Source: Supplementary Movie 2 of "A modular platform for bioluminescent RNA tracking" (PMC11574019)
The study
The authors build "RNA lanterns", two halves of a split luciferase (NanoBiT) fused to the RNA-binding proteins MCP and PCP. Both proteins bind a short RNA tag (M-3-P) placed in a transcript; this is designed to bring the luciferase halves together so that they emit light when the substrate furimazine is present. They test the system in lysates, cells and mice.

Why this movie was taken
It is a sample of live imaging of a tagged model transcript during cellular stress. HEK293T cells stably expressing the lanterns were transfected with mCherry-β-actin carrying M-3-P in its 3′ UTR, then given medium with furimazine and sodium arsenite, a stressor. Single greyscale panel: brightness is luminescence, intended to report the tagged RNA with lantern bound; no excitation light is used. Wide-field EMCCD camera, 40× objective, 90 s acquisitions taken continuously; the movies last 40-60 min. This file has 40 frames and no printed clock. Scale bar 20 µm.

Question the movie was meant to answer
How do the level and distribution of the luminescence signal in the cells behave over time under arsenite?

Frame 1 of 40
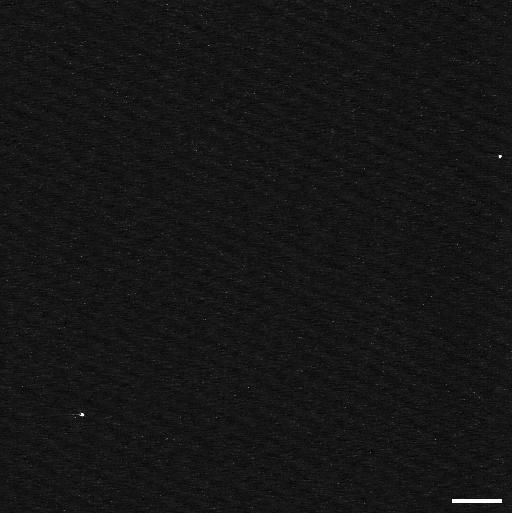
These HEK293T cells make both halves of a split luciferase, one fused to MCP and the other to PCP. Where a cell also transcribes the transfected mCherry-β-actin message, the two coat proteins should bind neighbouring hairpins of the M-3-P tag in its 3′ UTR and bring the halves together. The rebuilt enzyme oxidises furimazine and emits light, so signal needs tagged RNA, both lantern halves, substrate that has entered the cell, and oxygen.

Arsenite is the perturbation. In other work it causes oxidative stress and activates the kinase HRI, which phosphorylates eIF2α and blocks translation initiation; ribosomes run off, and the freed mRNAs can condense with G3BP1 into stress granules within tens of minutes. The test is whether the tagged message stays spread through the cytoplasm or gathers into foci, and how total light changes.

At this moment no cell gives detectable lantern light: even brightened, the field is camera noise without cell outlines. The two isolated specks are probably cosmic-ray hits or hot pixels rather than RNA granules. This darkness does not show that the RNA is absent; probably furimazine has not yet reached the cells in useful amounts, or the emission is still below the noise.

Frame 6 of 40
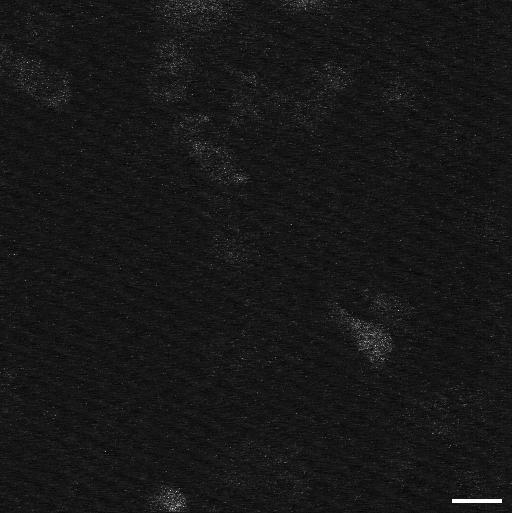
The cells are now lighting up, most likely because furimazine is entering them and reaching lanterns that had already assembled. The tapered cell and the bright cell cut by the bottom edge stand out from the noise first, within two to three acquisitions (3-4.5 min), and the elongated and oval cells are only slightly behind. All are still brightening. This shared rise across separate cells fits substrate uptake better than each cell making new tagged message at the same moment. An early arsenite effect on lantern assembly or RNA level cannot be excluded, so the rise should not be read as increasing RNA.

The cells differ widely in brightness, probably because transient transfection gave them different amounts of the tagged transcript, though lantern level and substrate entry could add to this. The dimmest cells may include some light from halves pairing without RNA.

Within cells the light is diffuse and no persistent foci stand out, so there is no visible RNA condensation yet, although small granules could be lost in the photon noise. The two specks seen at the start have vanished, supporting their reading as camera events.

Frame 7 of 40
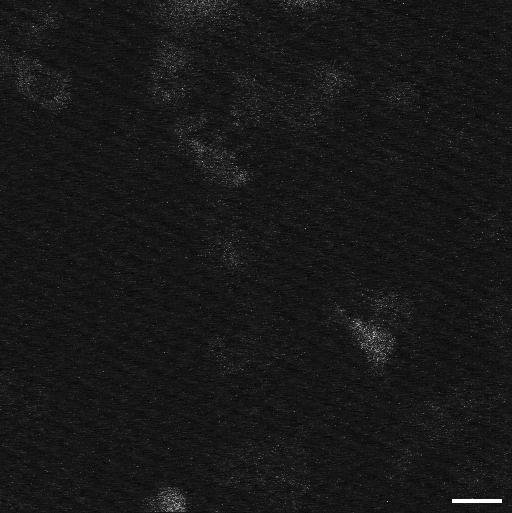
Lantern light is now revealing where the complex sits inside one cell. The oval cell at the upper left shows a bright rim around a dim centre roughly 7-8 µm across, a pattern already hinted at two acquisitions ago and less distinct in the one between. The dim centre is probably the nucleus, with the tagged message and bound lantern mostly in the surrounding cytoplasm, as expected for an exported β-actin mRNA. The coming and going of the rim at this low photon count is more safely read as noise than as RNA leaving the nucleus; a vacuole is possible without a nuclear marker.

The other cells keep brightening together, by about a quarter in this one acquisition, and a faint new patch below mid-field may be another cell rising above the noise. Both fit continuing furimazine entry. The tapered cell's light stays spread through its body, with no distinct foci, so this frame gives no evidence that arsenite has condensed the tagged RNA.

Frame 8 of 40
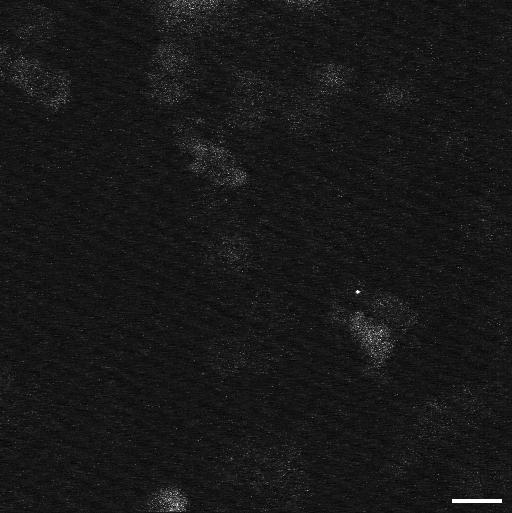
The lantern-bearing cells are still gaining light, by roughly 15-20% in nearly every cell over this 90 s acquisition. Furimazine entry therefore has not yet balanced its consumption. The rise is shared by bright and dim cells alike, which again suggests supply of substrate rather than separate changes in each cell's RNA.

The oval cell at the upper left shows its rim less crisply, but its centre remains dimmer than its edge by about as much as one acquisition ago, so the nuclear reading stands as probable and photon noise explains the weaker outline. The tapered cell's narrow tip is also fainter and its upper end looks blunter, but retraction cannot be told from noise yet.

The new point just outside the tapered cell is probably a cosmic-ray hit: it is very compact, far brighter than any cell and absent one acquisition earlier. A stress granule would be expected inside a cell's cytoplasm, and no cell shows convincing foci, so arsenite has not visibly condensed the tagged message.

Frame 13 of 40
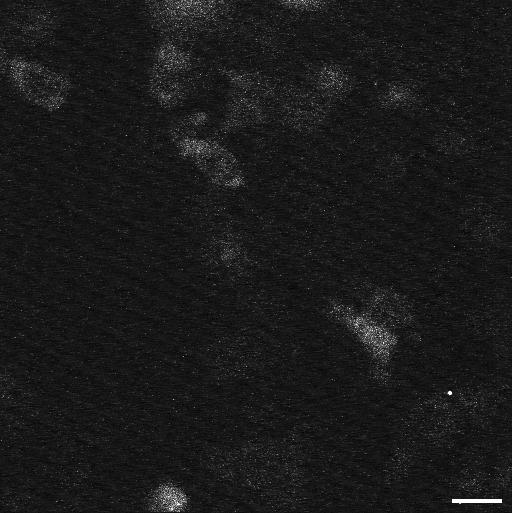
The cells are changing shape while the lantern-bound message stays diffuse in their cytoplasm. Over about 7.5 min the tapered cell fills a narrow process away from its body, visible by the next acquisition and then maintained, so the earlier hint of retraction does not hold. The elongated cell above mid-field brightens and broadens at its upper end, then narrows again, with a small patch of light now just beyond it. Actin-driven protrusion or blebbing probably moves cytoplasm, and the tagged RNA with it; in wide-field, a thicker region also looks brighter without more RNA.

The oval cell at the upper left has a clear rim around a dim centre in the last two acquisitions, supporting nuclear exclusion, though still without a nuclear marker.

Every measurable cell has brightened, by about 60% over the interval, with the gain slowing in the last acquisition; light has not fallen under arsenite. No lasting cytoplasmic foci are clear. The very bright isolated points each last one acquisition, as expected of camera hits, but a fainter point beside the upper-right cell is seen more than once at the same place, so it may be a real structure.

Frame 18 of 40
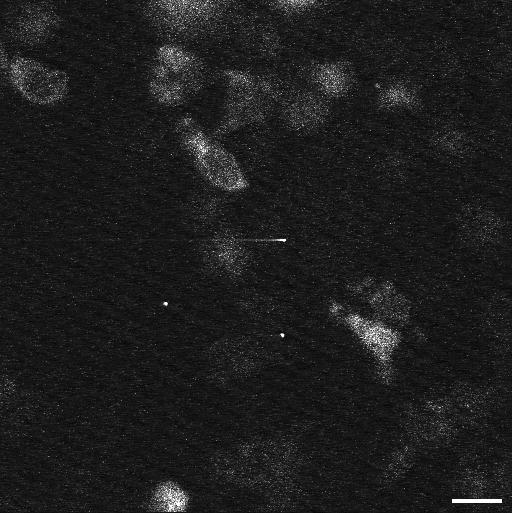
The elongated cell draws in a curved process and keeps its tagged message with it. The hooked process first shortens into a small knob within about 5 min, then straightens over the last two acquisitions into a tapered upper end that still carries a faint knob, with brighter light at its base. The patch I described just beyond this cell was therefore part of this process. Actomyosin contraction probably drives the shortening; the bright base may be thicker cytoplasm rather than condensed RNA.

Every cell brightens, and the gain steepens late, so light nearly doubles over the interval. Continued furimazine accumulation is a simple explanation, but uptake alone would be expected to slow down; arsenite could also be changing membrane permeability, lantern assembly or RNA stability. The stronger light shows a dim centre in the elongated cell too, supporting nuclear exclusion.

The faint point beside the upper-right cell keeps recurring, unlike a camera hit. It could be a process tip or a granule. In the flat cells at the lower right and near the bottom edge a few faint spots also recur at the same places, still close to photon noise, but no cell shows widespread foci.

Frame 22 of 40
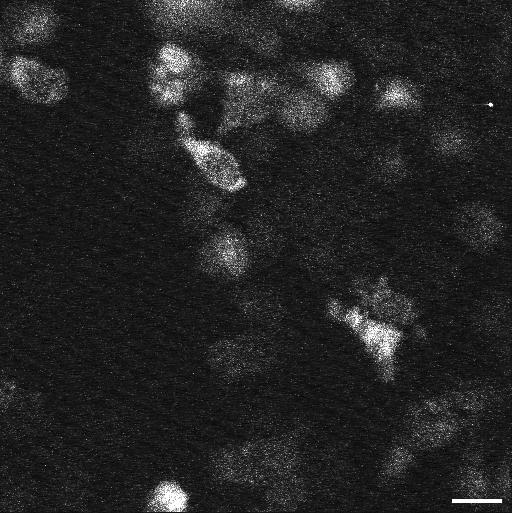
The cells gain lantern light together and fast, bright and dim alike: it roughly doubles over these 6 min, the steepest rise so far. A shared cause acting on all cells fits best, such as faster furimazine entry; an uptake step made leakier by arsenite is one guess. If arsenite has already blocked translation, as in other work [PMC5344523], newly made lantern protein is an unlikely source. Better RNA stability or lantern assembly under stress remains possible, and this movie cannot separate them.

The elongated cell is remodelling its upper end: it broadens into a shoulder, bends out a hooked process, then straightens and fills that process. Its rim and dim centre are now clearer, as expected if the tagged message is mainly cytoplasmic. The tapered cell gains a bright swelling in its neck, roughly 6 µm across, too large for a typical stress granule and probably pooled cytoplasm.

The brighter light also reveals small spots held at fixed places in a few flat, dim cells: a cluster in the broad lower-right cell, several in the cell near the bottom edge, and one in a dim cell right of mid-field. They may be tagged RNA gathered into granules. Because they stand out from the surrounding haze no more than in the last interval, they are probably becoming visible rather than forming now. The point beside the upper-right cell persists.

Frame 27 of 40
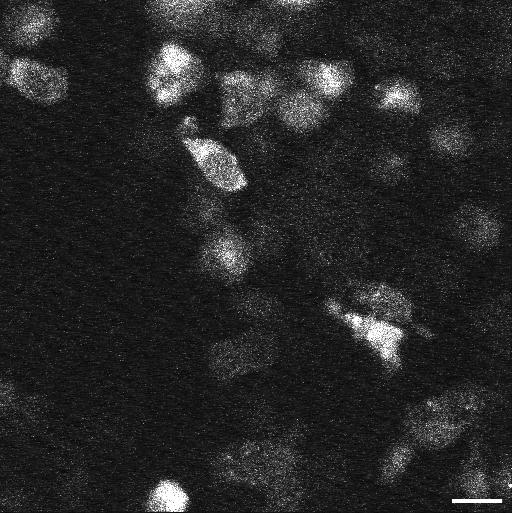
The shared rise in lantern light is ending. Cells gain about another third over these 7.5 min, nearly all of it early, and the last two acquisitions are almost level at roughly 39-41 min. Substrate entry and consumption may be reaching balance.

Some tagged message sits in spots in the dimmer, flatter cells. The broad cell at the lower right keeps a cluster about 4 µm across and a second smaller one; the broad cell near the bottom edge holds several spots, including ones now easier to see toward its far side. These are the same places that carried faint spots earlier, so the spots are persistent. Stress granules seen under arsenite in other work would look like this, but there is no G3BP1 marker, and the earliest minutes are too dim to tell whether arsenite induced them. Thick, bright cells still look diffuse, though out-of-focus light could hide granules there.

Cells also keep remodelling. The elongated cell folds its process sideways into a small knob joined by a thin, dim neck. The tapered cell's neck swelling spreads into a smooth taper, supporting pooled cytoplasm, while its lower process shortens. Its neighbour draws in ragged projections and rounds its upper edge, probably by actomyosin contraction.

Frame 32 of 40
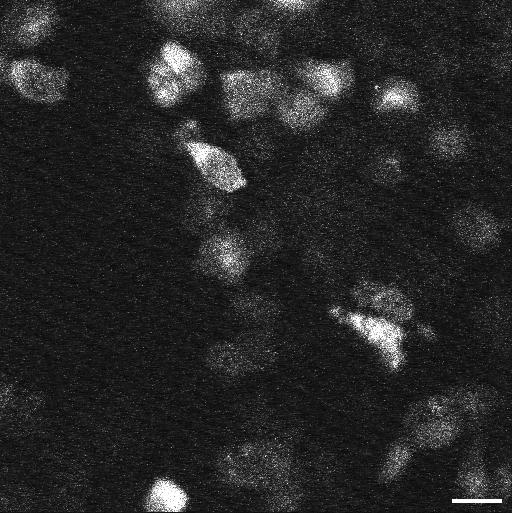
The tagged message keeps its spots in the flat cells but does not condense more widely. In the broad lower-right cell the main cluster stays at the same place and stands out from the haze as well as before or slightly better, the smaller second cluster is softer but present, and the bottom-edge cell holds about a dozen spots, no more than earlier. Their persistence over many acquisitions argues against photon noise and fits small granules. That they do not multiply fits work in which only about 3% of β-actin mRNA entered stress granules under arsenite [PMC3088712], so a mainly diffuse signal is not evidence that granules are absent. The point beside the upper-right cell also stays single.

Lantern light has peaked and is level in most cells, within a few per cent, so substrate entry and consumption may be close to balance.

Cell shape is still changing. The elongated cell's knob swells into a dim, rounded lobe beside a brighter shoulder, probably a bleb receiving some cytoplasm. Its side rims become less distinct from its centre while the bright shoulder at one end stays, perhaps as the cell rounds and more cytoplasm overlies the nucleus. The tapered cell narrows its far tip into a small bead on a thin neck, while its lower process fills with light in the last acquisition, probably as cortical contraction redistributes cytoplasm and the RNA within it.

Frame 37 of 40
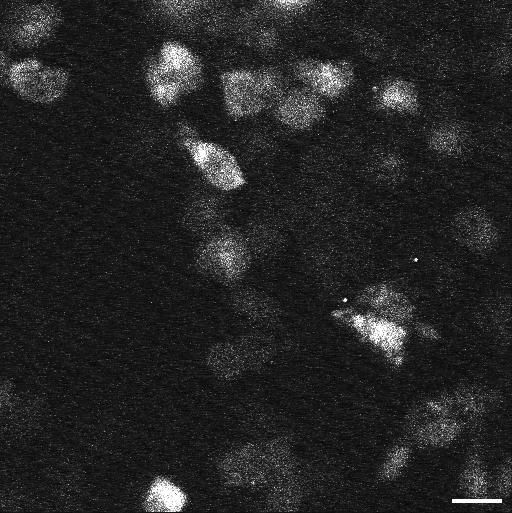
The cells are now slowly losing lantern light, about 54-55 min into the recording. Seventeen of eighteen measured cells dim, by a median of about 9% over 7.5 min; the exception is the very bright cell at the bottom edge, where the display saturates. A loss shared by cells of every brightness fits furimazine running down or luciferase inactivation, though falling RNA or lantern assembly under arsenite would look the same. Most of the signal remains, so tagged message and lantern still coexist.

The spots in the flat cells persist as the haze dims with them. The cluster in the broad lower-right cell is still distinct, the bottom-edge cell keeps its spots with small shifts in place, and the point beside the upper-right cell stays single. Their number does not rise, so condensation has not advanced. The sharp points outside cells last one acquisition each, so they are camera hits.

Remodelling continues on a smaller scale. The elongated cell's dim lobe shrinks within about 3 min to a narrow, faint process while the bright shoulder remains, consistent with a bleb being retracted by cortical actomyosin. The tapered cell's far bead becomes a pointed tip, and its lower process broadens early, then narrows to a stub. Its neighbour briefly bulges at one edge, then rounds up again.

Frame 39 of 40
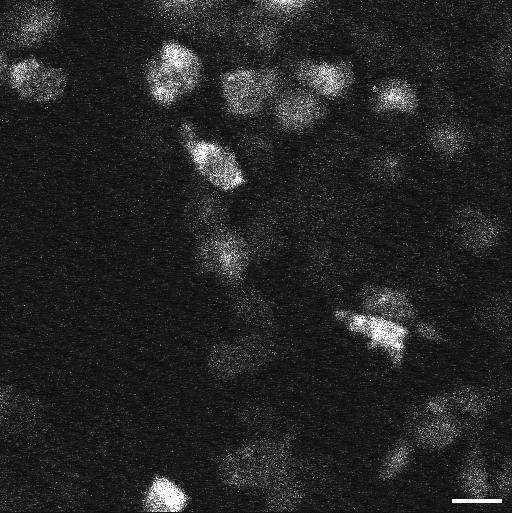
The cells keep their tagged message and lantern working together close to an hour into the recording, with light nearly unchanged over these 3 min apart from a further slight dimming in many. The activity is mainly in cell shape. The tapered cell thickens the neck leading to its pointed tip, while the lower edge of its body becomes ragged and hollowed beside the remaining stub. Cortical actomyosin is probably shifting cytoplasm, and the RNA in it, between regions. Its neighbour becomes more compact, and the elongated cell narrows and straightens its faint process while keeping a bright shoulder. In other epithelial-type cells, arsenite made edges retract toward the nucleus after about 30 min [PMC3088712], so some of this reshaping could be a stress response.

Condensation still does not spread. The lower-right cluster remains distinct at its usual place and the point beside the upper-right cell persists, so both are stable structures rather than passing noise. A small bright spot in the tapered cell's neighbour is distinct only in the latest acquisition, so it could be a granule or noise.

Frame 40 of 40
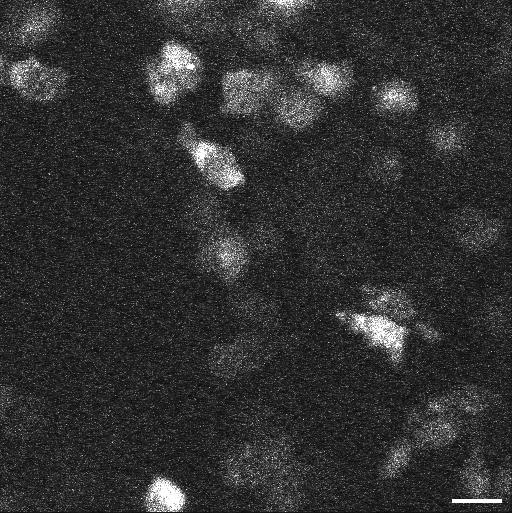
The cells end the recording, about an hour in, with most of their lantern light, roughly a tenth below the peak near 40 min, so the tagged message and lantern remain together under arsenite. The grainier background extends into cell-free areas, so it is not extra cellular light.

The cluster in the lower-right cell can still be made out above this background, but spots have not spread through the cells. The bright spot in the tapered cell's neighbour has gone, favouring noise. A compact, intense spot appears in the large bright cell at the top, but such a sudden onset fits a camera hit better than a growing granule; no later frame can test this.

The tapered cell's hollowed lower edge fills in and the elongated cell's faint process widens slightly, probably as cortical tension shifts cytoplasm.

Overall, light rose slowly, then steeply in all cells, peaked and eased off, while the RNA stayed mostly diffuse apart from lasting spots in a few flat cells. Small stress granules in thick or bright cells could still be hidden by 90 s exposures, out-of-focus light and unbound message.

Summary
HEK293T cells make two luciferase halves fused to MCP and PCP. Binding to M-3-P in the mCherry-β-actin message is designed to rejoin the halves, which then oxidise furimazine and emit light. No cell is detectable at the start. The tapered cell and a bright cell at the bottom edge appear within 3-4.5 min, and others follow by about 7 min (frame 6). Light rises slowly to about frame 15, then steeply in every cell, about fourfold by frame 27 (roughly 40 min), peaks, and falls by about a tenth by 60 min. Furimazine entry most simply explains the shared rise, and substrate running down the later loss, but the late steepening is not what simple uptake predicts. In other work arsenite activates HRI, blocks translation and drives stress granules [PMC5344523]. Here the light stays mostly diffuse, with lasting spots in a few flat, dim cells. Several cells reshape throughout, probably by actomyosin contraction, carrying cytoplasm and tagged message into and out of their processes.

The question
The movie answers this partly. The level is clear: luminescence rises from nothing (slowly in frames 2-15, steeply in frames 16-26), peaks near frames 27-30, then declines slightly in nearly all cells (frames 32-40). The brightest cells saturate the display, so their levels are understated. None of this can be read as RNA rising or falling, because furimazine supply, lantern assembly and RNA stability are not separated and there is no unstressed control. The distribution is mostly diffuse. Spots in the lower-right and bottom-edge cells recur at the same places from about frames 15-19 to the end; they become visible as light rises, do not fade and do not clearly multiply. They could be stress granules or other RNA-protein assemblies, and the first 20 min are too dim to show whether arsenite made them. In other cells only about 3% of β-actin mRNA entered stress granules under arsenite [PMC3088712], so a largely diffuse signal is compatible with granules. Photon noise, 90 s exposures, out-of-focus light or lantern not bound to RNA could hide more.

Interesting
First, some cells have a dim centre inside a brighter rim, clearest in the elongated cell (frames 20-28) and earlier in the oval cell (frames 13-16). The tagged message is probably mostly cytoplasmic, as expected for exported mRNA. Later the side rims even out and a bright cap at one end remains in both cells. Rounding, focus or gathering of message beside the nucleus could explain this; the last has been reported for β-actin mRNA under arsenite [PMC3088712]. I have moderate confidence in exclusion and low confidence in gathering, and lantern protein may itself be excluded from nuclei. A nuclear dye, optical sections and a tag-free transcript would test this.

Second, the elongated and tapered cells repeatedly extend, swell and withdraw processes over minutes while keeping their light. The motion is clear; its cause is not. It could be arsenite-induced contraction, since edge retraction was seen after about 30 min in other cells [PMC3088712], or ordinary motility. Untreated cells, a membrane marker and blebbistatin would separate these.

Third, a faint point beside the upper-right cell recurs from about frame 10 to frame 40, unlike single-frame camera hits. It could be a process tip, a cell fragment or an RNA granule; I have low confidence in any of these. G3BP1 and membrane markers, with single-molecule FISH for the tagged message after fixation, would identify it and the spots in the flat cells.

